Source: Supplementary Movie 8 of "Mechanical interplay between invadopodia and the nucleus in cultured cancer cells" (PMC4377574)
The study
The authors use light and electron microscopy on cultured human A375 metastatic melanoma cells to study invadopodia, actin-rich protrusions of the lower cell membrane that adhere to and degrade the matrix, and their relation to other parts of the cell.

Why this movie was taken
To follow actin and the nuclear lamina in one living cell while a microtubule inhibitor is added and later washed out. Red is LifeAct-Cherry (F-actin, including the actin cores of invadopodia), in standard epi-illumination. Green is lamin B1-GFP (nuclear lamina), in TIRF, which shows only lamina close to the glass; lamina farther away looks dim or dark. Nocodazole was added after 4 min; the washout time is not given in the text available. Cells sit on gelatin-coated glass. Single panel, one frame every 2 min for about 6 h; the printed clock (00:00 to 05:58) reads as h:min. Scale bar 10 µm. No structures are labelled in the first and last frames.

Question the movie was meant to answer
What happens to the actin structures and to the lamina near the glass, in place and time, during nocodazole treatment and after its washout?

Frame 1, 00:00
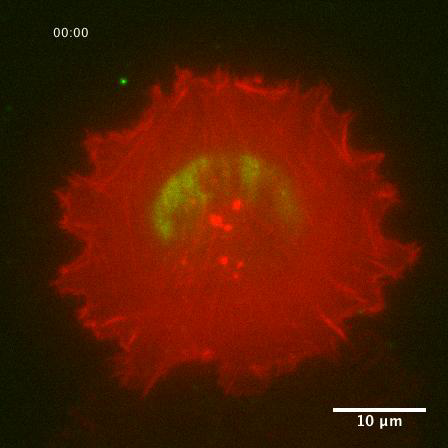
This A375 melanoma cell is spread flat and nearly radial on gelatin, with no clear front or rear, and it is still untreated. LifeAct reports short actin bundles and pointed, ruffled protrusions around its margin, where it probably grips the matrix. Beneath the cell centre it has about eight compact actin foci in two loose groups, probably invadopodia cores, though no degradation or core-protein marker confirms this and epi-illumination does not fix their depth.

In invadopodia generally, branched actin polymerisation pushes the membrane into the matrix, while microtubules help deliver proteases such as MT1-MMP and support elongation. Microtubules also position the nucleus, and in many cells their loss releases GEF-H1, raising RhoA-driven contractility. Nocodazole therefore tests whether the foci and the nucleus's placement above them depend on microtubules, and washout tests recovery.

The nucleus now brings its lamina near the glass only as a patchy arc, strongest along one flank. One group of foci, including the largest, lies in the arc's dim, concave interior, and the other lies beyond its open side, perhaps under nucleus too high for TIRF. The invadopodia may be indenting or lifting the nucleus, as proposed for elongating core bundles in cancer cells (PMC9953007), but a tilted nucleus or intervening organelles could equally take lamina out of TIRF range. A single frame cannot separate these.

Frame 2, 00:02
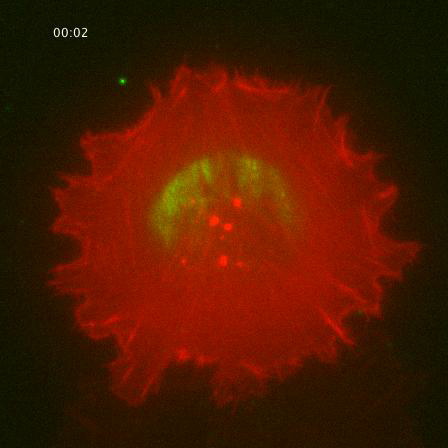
The untreated cell is remodelling its edge while keeping most of its central actin foci, so this is baseline turnover before nocodazole. Along the lower margin the cell pushes lobes outward by roughly 1 µm, one actin bundle reaches a little farther out, and a short new bundle appears. This probably reflects actin assembly and renewed matrix contact, with no coordinated spreading or retraction.

The three bright foci within the lamina arc persist nearly in place, as expected of anchored structures. In the other group, one small focus is lost and its neighbour dims, while a faint spot appears between the groups; these may be short-lived cores or small focus changes.

The nucleus keeps its arc, but the lamina patches near the glass are redistributed, with more signal on the weaker flank. The nucleus may be shifting or flexing slightly, and the foci still lie where lamina is dim.

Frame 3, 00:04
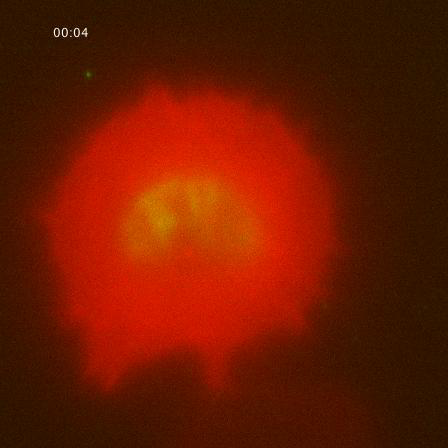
The cell has probably begun to pull in its margin, although this frame falls at about the time of drug addition and focus was lost as the field shifted. The foci and edge bundles blur into diffuse LifeAct signal, which is not evidence that actin has depolymerised. A faint spot remains where the brightest focus beyond the arc's open side should lie, so that core probably persists.

The cell's outline is narrower and smoother, especially along the flanks, while its lower lobes remain extended. Its footprint is about a fifth smaller than two minutes earlier. Blur softens an edge but would barely move its midpoint, so genuine retraction is the better reading, and drug-induced contractility or the mechanical disturbance of adding medium could each cause it.

The nucleus keeps roughly the same width and a dim notch on its open side. Its lamin B1 signal looks broader and stronger toward the inside of the arc, but with the focus altered this cannot be read as lamina settling onto the glass. A sharp frame is needed to judge the cores and lamina.

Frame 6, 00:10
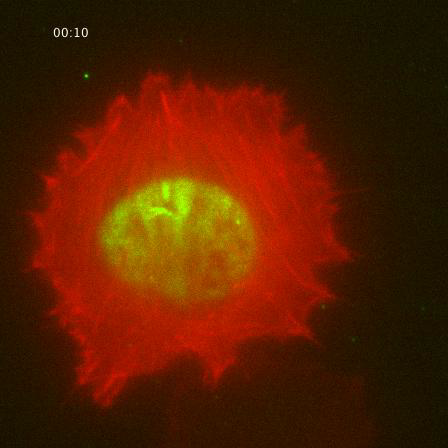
The cell contracts and loses its visible central actin foci within minutes of nocodazole, and its nucleus then settles toward the glass. By 00:06 the edge is sharp again, but the footprint has fallen from about 1,000 to 740 µm²: the upper margin and both flanks have pulled in 3–5 µm while the lower lobes hold. The foci are missing, so defocus alone is an unlikely explanation. By 00:10 the cell has already re-spread to about 880 µm². Nocodazole activates RhoA and shrinks breast cancer cells through released GEF-H1 (PMC7399486); the same is probable here but is not imaged.

Lamin B1 still forms an open arc at 00:06, although its upper rim has shifted about 3 µm toward the lower margin. It fills in over the next four minutes, and by 00:10 almost the whole oval underside lies within TIRF range. A bright curved band, new at 00:06 on the arc's inner edge, is probably a fold in a nuclear envelope that is being compressed or slackened.

This order fits invadopodia, or the microtubule-organised material around them, holding the lamina off the glass. It does not prove it, because the contraction falls in the same minutes and could itself dismantle the cores and press the nucleus down. Fine actin fibres also become clearer between nucleus and margin.

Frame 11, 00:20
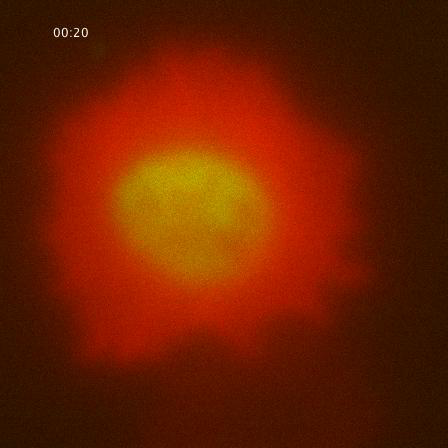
The cell re-spreads partway while still in drug and consolidates a contractile actin array between 00:10 and 00:18. Its footprint grows from about 880 to 930 µm² as straight LifeAct fibres sharpen between margin and nucleus, and by 00:18 thin strands also cross the nuclear area. The lower margin keeps its anchored bundles, but one small lobe narrows to a spike. The fibres fit RhoA-driven stress-fibre assembly after microtubule loss, though neither RhoA nor microtubules are imaged.

The distinct cores stay absent, but actin assembly beneath the nucleus is not wholly suppressed. By 00:18 very faint compact spots lie at up to three of the pre-drug core positions on the glass; two adjoin the bright lamina fold, where stray signal may contribute, while the lower one does not. Another spot, at the lower nuclear rim where no core stood before, brightens from 00:10 to 00:18 and may be a new core.

The nucleus keeps most of its underside near the glass, but its lamina changes from fairly even to striped, with dim grooves between brighter ridges roughly parallel to the fibres. Basal actin cables may be indenting the lamina; wrinkling under altered tension could also do this.

At 00:20 focus is lost and the field shifts, as at drug addition. This may mark the washout, but the blur says nothing about actin or lamina.

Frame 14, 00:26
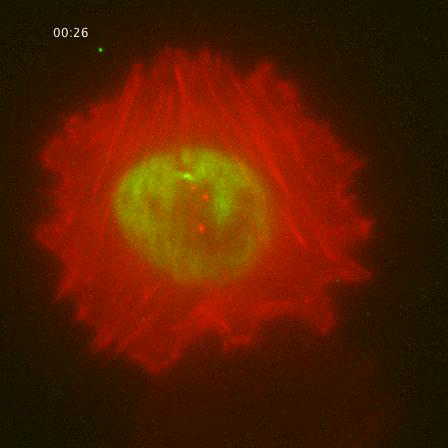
The cell rebuilds actin foci beneath its nucleus at the same places on the glass that held cores before the drug. Two spots are clear and one faint at 00:22, and all three are distinct by 00:24 and persist through 00:26. Each lies within about 0.3 µm of a pre-drug focus: a pair that stood inside the lamina arc and the brightest one beyond its open side. Something local probably outlasted the actin, such as adhesion remnants or a degraded pit in the gelatin, though neither is imaged.

The clear return within two minutes of the 00:20 disturbance fits washout at that moment, since microtubules typically begin regrowing within minutes and could restore delivery or lower RhoA signalling. The hints of signal at these sites by 00:18 mean assembly may already have begun, so the link is not proven.

The nucleus still has much of its lamina near the glass at 00:22, but a dim central zone deepens by 00:26, with the foci inside it. Growing cores may be pushing the nucleus up; however, the zone also extends beyond them toward the nuclear flank, so regrown microtubules or nuclear tilt could contribute. The bright lamina streak beside the uppermost foci, perhaps a fold, shortens.

Stress fibres remain prominent, so the cores can return without their disassembly. Along the lower margin, one lobe advances and a spike broadens into a ruffled tip, suggesting renewed protrusion.

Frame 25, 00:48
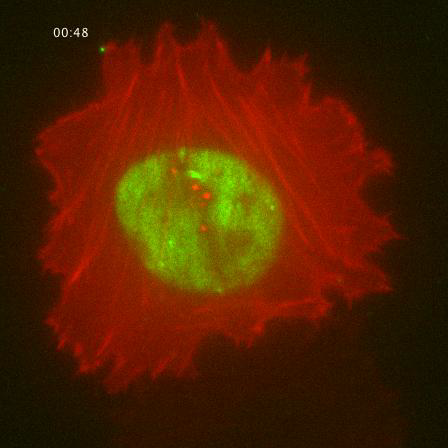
The cell keeps its rebuilt actin cores and reoccupies more of its pre-drug sites while spreading outward. The three foci stay in place for over 20 minutes, as anchored invadopodia would. A small fourth appears beside the upper pair by 00:36, where a faint spot had formed at 00:02, and a fifth near the nuclear rim by 00:48, also on a pre-drug focus. The upper pair grows brighter while the lowest core fluctuates. Reuse of five old positions makes chance placement very unlikely and points to a local memory in adhesions or matrix.

The nucleus brings more lamin B1 into TIRF range even as the cores persist. Sharper focus from 00:36 explains some of the brightening, but the dim zone also contracts, leaving a groove through the foci and core-free patches on one flank. By 00:48 lamin B1 directly over the three main cores is about three-quarters of that a micrometre or so away. Growing cores therefore do not push up the whole nucleus, but local indentation is supported; the core-free patches need another cause.

The margin extends in most directions as ruffled lobes and spikes, taking the footprint from about 950 to 1,110 µm², beyond its untreated size, although the lower concave edge pulls in. Renewed Rac-driven protrusion after microtubule regrowth is possible, but stress fibres persist, so contractility has probably not fully relaxed and washout at 00:20 remains an inference.

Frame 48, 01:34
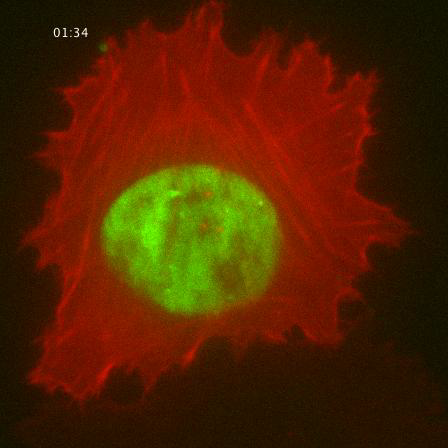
The cell holds its actin cores in place while the nucleus slides and turns over them, then begins losing the cores. The upper pair and the lowest focus stay nearly fixed through 01:18, while the lamina fold beside them drifts away with the nucleus. The nucleus shifts about 2.5 µm toward the lower margin, and its lamina marks suggest a modest rotation. The cores are therefore probably anchored to the matrix, not carried by the nucleus. Regrown microtubules and dynein commonly drive nuclear rotation, but actomyosin pulling is possible.

By 01:26 the upper foci weaken, and by 01:34 only faint spots remain. One of these, beside the lowest core, marks a pre-drug site that had stayed nearly empty since nocodazole. Edge bundles stay distinct, so core turnover is more likely than defocus alone. The lamina brightens and its broad groove narrows, leaving small pits at the remaining foci, which fits local indentation. A larger core-free dim patch roughly accompanies the nucleus, suggesting nuclear shape.

The margin advances below the nucleus and at the upper corner opposite the drawn-out lower lobe, while its flank retracts between anchored spikes. This is remodelling, not uniform spreading.

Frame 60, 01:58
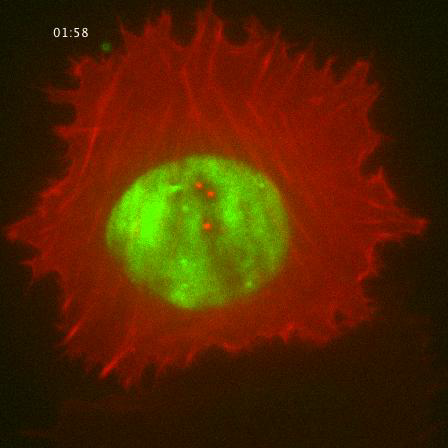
The cell rebuilds actin cores at sites where they had almost vanished, a second reuse of the pre-drug positions, so these places apparently remain competent for assembly. LifeAct signal returns first at the lower site by 01:46; the upper pair follows by 01:54, and all three are compact and bright at 01:58. The small focus beside the lower one meanwhile fades again, nearly to background. This staggered return favours actin turnover on persistent matrix contacts over a focus change, although adhesion proteins are not imaged.

The lamina's dim groove becomes more distinct around the returning cores, consistent with local indentation: lamin B1 over them again falls to about 70–75% of its surroundings. The groove also continues into the core-free patch, and lamina stripes vary elsewhere, so the cores cannot explain the whole pattern. The nucleus shifts slightly back from the lower margin without carrying the cores.

The drawn-out lower lobe retracts, leaving thick actin bundles at its edge, and the long stress fibre on that flank fades. Both lateral tips and the upper corner above that flank extend, so the cell redistributes its protrusions, probably through adhesion turnover.

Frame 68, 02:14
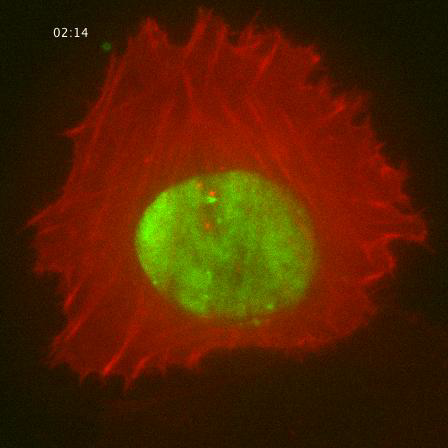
The cell slides its nucleus toward the flank where the margin is filling in, while the actin cores again stay at their sites beneath it. The movement quickens after about 02:06, and the lamina fold travels with the nucleus until it reaches the upper pair. This strengthens the case for matrix-anchored cores that the nucleus can pass over, with dynein on regrown microtubules or actomyosin as possible drivers.

The cores weaken one by one: the upper pair by 02:06, the lower by 02:08. One of the upper pair is bright again by 02:12, and the lower recovers slightly by 02:14, so assembly appears to fluctuate independently at each site.

The lamina loses most of its stripes and broad groove as the cores weaken, keeping a small dark pit at the lower core. This fits local indentation, but nuclear movement may also be smoothing the lamina by relieving folds or tension.

The opposite flank retracts, as does its facing upper corner, while the lower lobe re-extends, so protrusion is redistributed rather than uniformly directed.

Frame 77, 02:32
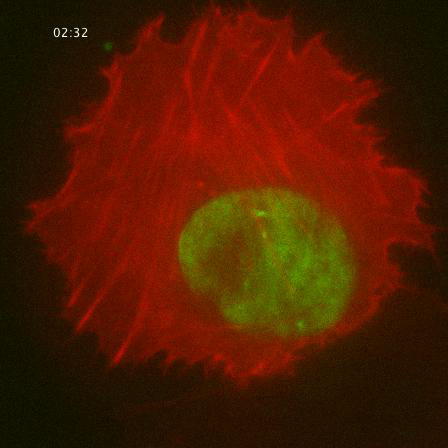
The cell carries its nucleus off the upper pair of actin cores, which stay at their sites as it moves toward the opposite flank and slightly downward. The nucleus slides steadily until about 02:26, then slows, taking its lamina fold along. Both cores are still visible beyond its rim at 02:24, but by 02:32 only one is distinct. The lower core fades by about 02:24 while still beneath the nucleus, so cover alone does not determine core survival.

The nucleus opens a broad dim zone toward its trailing side from 02:20, and by 02:26 a shallow notch forms in the adjacent rim. No cores are visible in this zone, so cores are not required for large-scale lamina loss from TIRF range. Tilt, nuclear deformation by pulling forces, or organelles gathered around regrown microtubules are likelier; overall dimming may be partly optical.

The lower concave margin advances as ruffles while the neighbouring lobe retracts along its anchored bundles, suggesting local Rac-driven protrusion with adhesion release.

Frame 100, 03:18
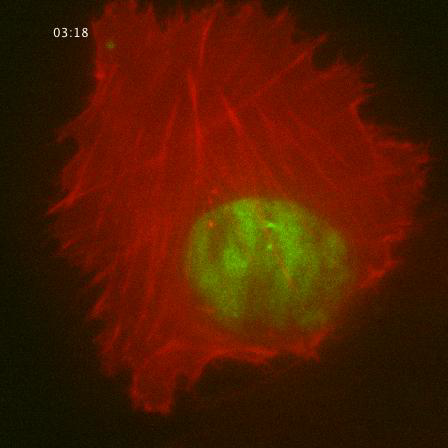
The cell re-forms an actin core at its old lower site, now under the nucleus's trailing side, and a groove in the lamina runs out from it. The core returns by about 02:46, as the broad dim zone and rim notch fill in, and stays fixed through 03:18 on the same spot of glass it held before nocodazole. Weaker foci, one of them an upper core site, persist along the nuclear rim or just outside it. The site memory therefore lasts hours and does not depend on continuous occupation.

The lamina refills around this core, so cores do not necessarily lift the whole nucleus. Local indentation fits the groove's end at the core, but the groove extends well beyond it, where nuclear shape or actin cables must contribute. By 03:10 the lamina is striped, partly parallel to a thin actin strand crossing the nuclear area, suggesting cable indentation. Lamina along the lower side dims, perhaps from tilting as the adjacent margin retracts into a concave, actin-bundled edge. The nucleus itself now drifts only slightly.

The cell redirects protrusion, extending a lobe beside that edge and, farther away, its upper corner, while the stress-fibre flank draws in; the opposite flank retracts low down but advances higher up. Assembly of the concave bundle suggests local actomyosin contraction between anchored points.

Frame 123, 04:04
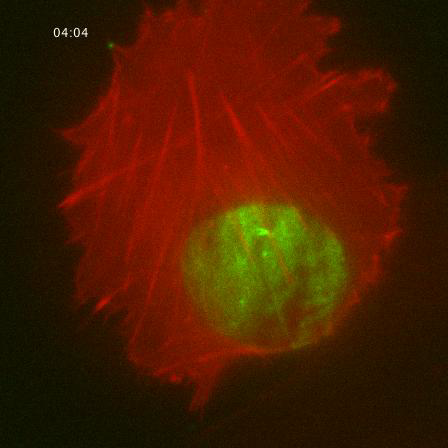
The cell dims its last distinct core beneath the nucleus to a barely visible spot, but the lamina groove disappears first. The core stays fixed on its old site as the nucleus moves toward the concave edge until 03:34, bringing the rim to within about 1 µm of it, then drifts partly back. By 03:48 the groove has filled in, while the core remains clear just inside the rim until 03:56 and is faint by 04:04. A core can thus persist without a visible groove, so indentation may need the nucleus positioned or pressed over it.

The nucleus passes through a strongly striped stage around 03:26–03:34, then brings a more even lamina near the glass, while its lower flank opposite the core becomes mottled. Thin actin strands, in line with the stress fibres, still cross dim lines in the lamina, so cable indentation remains plausible.

The cell draws in its upper corner, lateral flank and lower lobe, leaving a smooth actin arc against the nuclear rim and one narrow spike. A ruffled lobe extends from the other upper flank between 03:56 and 04:04, so protrusion continues locally amid probable actomyosin-driven retraction.

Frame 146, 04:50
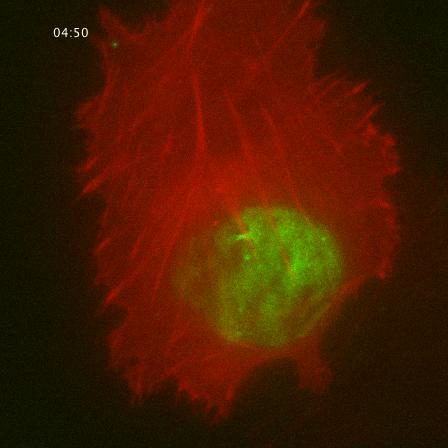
The cell lifts one flank of its nucleus away from the glass without rebuilding bright actin cores beneath it. From 04:12 the lamina dims on the flank facing the long stress fibres, and by 04:34–04:42 a sharp boundary separates it from the brighter remainder. The only compact LifeAct spots nearby are two small ones, at the old lower site on the nuclear rim and at one old upper site outside it. They are fixed and far smaller than the dimmed area, so this again argues against cores as the sole cause. The mottled opposite lower flank meanwhile brightens, which suggests tilting or rolling of the nucleus; organelles or regrown microtubules beneath the dim side could contribute. The lamina fold and nearby spot shift toward the dim flank more than the far rim does, fitting slight rotation or deformation.

Two actin strands stay aligned with dim lines in the lamina, one crossing beside the fold, so cable indentation remains plausible.

The smooth actin arc gives way by 04:20–04:28 to ruffled protrusions, leaving a notch between two lobes by 04:50. The stress-fibre flank and the opposite upper lobe retract into spikes. Protrusion probably shifts locally as adhesions turn over.

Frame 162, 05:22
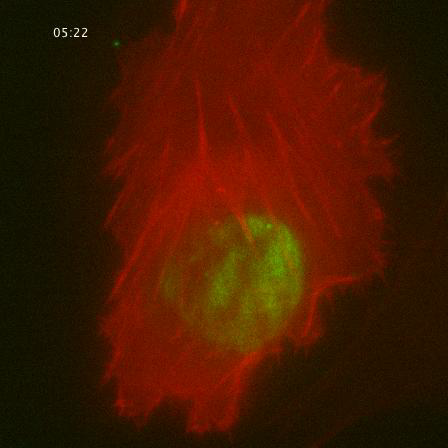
The cell slides and turns its nucleus toward the stress-fibre flank, with no actin core beneath it except a small one fixed at its rim on the old lower site. The far rim and lamina fold travel much farther than the leading rim, which nearly stalls after 05:00, so the visible nuclear footprint narrows. The nucleus may be compressed against that flank's actin cables or rolling out of TIRF range. The fold moves down while a lamina spot near the opposite rim moves up, which favours rotation, probably driven by actomyosin or dynein.

The actin strand that met the fold stays nearly fixed as the nucleus passes over it, so it is probably substrate-anchored. Lamina divides into stripes by 05:12–05:22 and the fold fades into a dim zone. Some grooves follow actin, but broader ones lack a visible cable, so buckling is also plausible.

The lobe beside the concave edge retracts by about 05:06, followed by new protrusion nearby. The lower margin advances as ruffles, while the upper stress-fibre flank draws in, suggesting local adhesion turnover.

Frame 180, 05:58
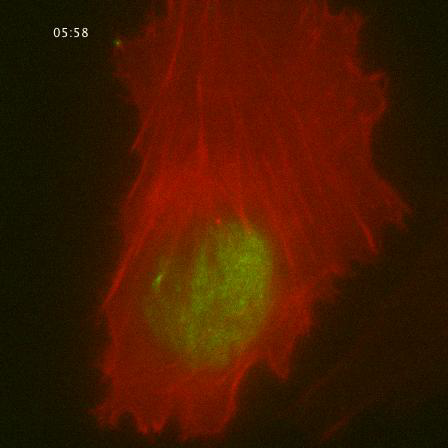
The cell keeps moving its nucleus toward the stress-fibre flank, sliding it off actin strands that barely move. The strand that crossed the lamina at 05:22 only meets the rim by 05:58, and another now lies wholly outside it. The main lamina body becomes more even as they leave, which supports local cable indentation, although relief of buckling could also contribute. The leading rim advances again, but less than the trailing rim. A bright lamina streak sharpens there by 05:52–05:58, perhaps a new fold as the nucleus compresses against the flank.

The cell dismantles its concave actin arc by about 05:40 and fills the notch with ruffles, while a nearby bundle strengthens at the margin. The middle of the stress-fibre flank retracts as the corner above it and parts of the opposite flank advance, so adhesion and protrusion are probably being redistributed.

One small actin focus brightens again at the nuclear rim. It stands on the same spot of glass as the brighter lower core of the untreated cell, so it is probably the same invadopodial site, re-formed repeatedly over six hours. The other early sites are empty or nearly so, and core recovery was therefore strong at first but only one site is clearly occupied at the end.

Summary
This melanoma cell builds actin cores, probably invadopodia, on a few fixed sites beneath a nucleus whose lamina height responds to cores, stress fibres and the nucleus's own movement. At 00:00 about eight cores lay in and beside a lamina arc open toward them. Within minutes of nocodazole the cell contracted, its footprint falling from about 1,000 to 740 µm², and the cores vanished (by 00:06); then the lamina settled near the glass (by 00:10). The cell partly re-spread and its stress fibres sharpened by 00:18, consistent with RhoA-driven contractility, which was not imaged. After a second disturbance at 00:20, probably the washout, three cores became distinct by 00:24, each within about 0.3 µm of a pre-drug core. The cell outgrew its original footprint by 00:48. The cores stayed fixed as the nucleus slid and turned over them, faded around 01:34, and reassembled by 01:58. From 02:14 to 02:32 the nucleus moved off the upper pair. The lower site was reoccupied from about 02:46 until 03:56, flickered, and was bright again at 05:58. By then the initially radial cell was elongated along its stress fibres, extending beyond the field, with its nucleus displaced toward one end.

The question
The movie answers this partly. Nocodazole was followed by contraction and loss of the central cores but not the edge bundles (00:06), and then by the lamina filling in across the nuclear underside (00:10). Faint signal at old core sites by 00:18 hints that assembly resumed just before the inferred washout; distinct cores followed at 00:22–00:24, and a dim lamina zone reopened around them by 00:26. Recovery was partial: five or six old sites were reoccupied at some time, most of the lamina stayed near the glass, and only the lower site was clearly occupied at the end. Lamin B1 over the main cores fell to about three-quarters of its surroundings (00:48, 01:58), which supports local indentation, but lamina also dimmed without matching cores (02:26, 04:50). In the study's companion movie, with nocodazole left in for nearly three hours, another cell also contracted by about 17%, lost most cores and brought more lamina near the glass; one or a few cores survived, but the lost set did not return and the cell did not regain its footprint. That favours washout as the cause of recovery here. One cell per condition, an inferred washout time, contraction and defocus at drug addition, and no vehicle control or microtubule marker leave causality open.

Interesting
First, cores reappeared on the same spots of glass after nocodazole (00:24), after spontaneous fading (01:58), and at the lower site up to 05:58, while the nucleus moved independently. Persistent adhesions or degraded matrix pits may template reassembly. I am confident of the site reuse, not of its cause; imaging Tks5, vinculin and fluorescent gelatin would test it.

Second, lamina grooves lined up with nearly stationary actin strands, and the lamina became more even as the nucleus slid off them (05:22–05:58). Basal cables may indent the nucleus, though buckling could contribute. My confidence is moderate; laser-cutting single cables while imaging lamina height by interference or 3D microscopy would test it.

Third, the whole cell contracted in the same minutes that cores and lamina changed. Nocodazole is known to activate RhoA and shrink breast cancer cells through GEF-H1 (PMC7399486), so contractility, not only loss of microtubule support, may dismantle cores and flatten the nucleus onto the glass. The contraction is clear, its causal role uncertain; nocodazole with a ROCK inhibitor, a microtubule marker and vehicle-treated cells would separate these, and would also show whether the later elongation is linked to the drug.

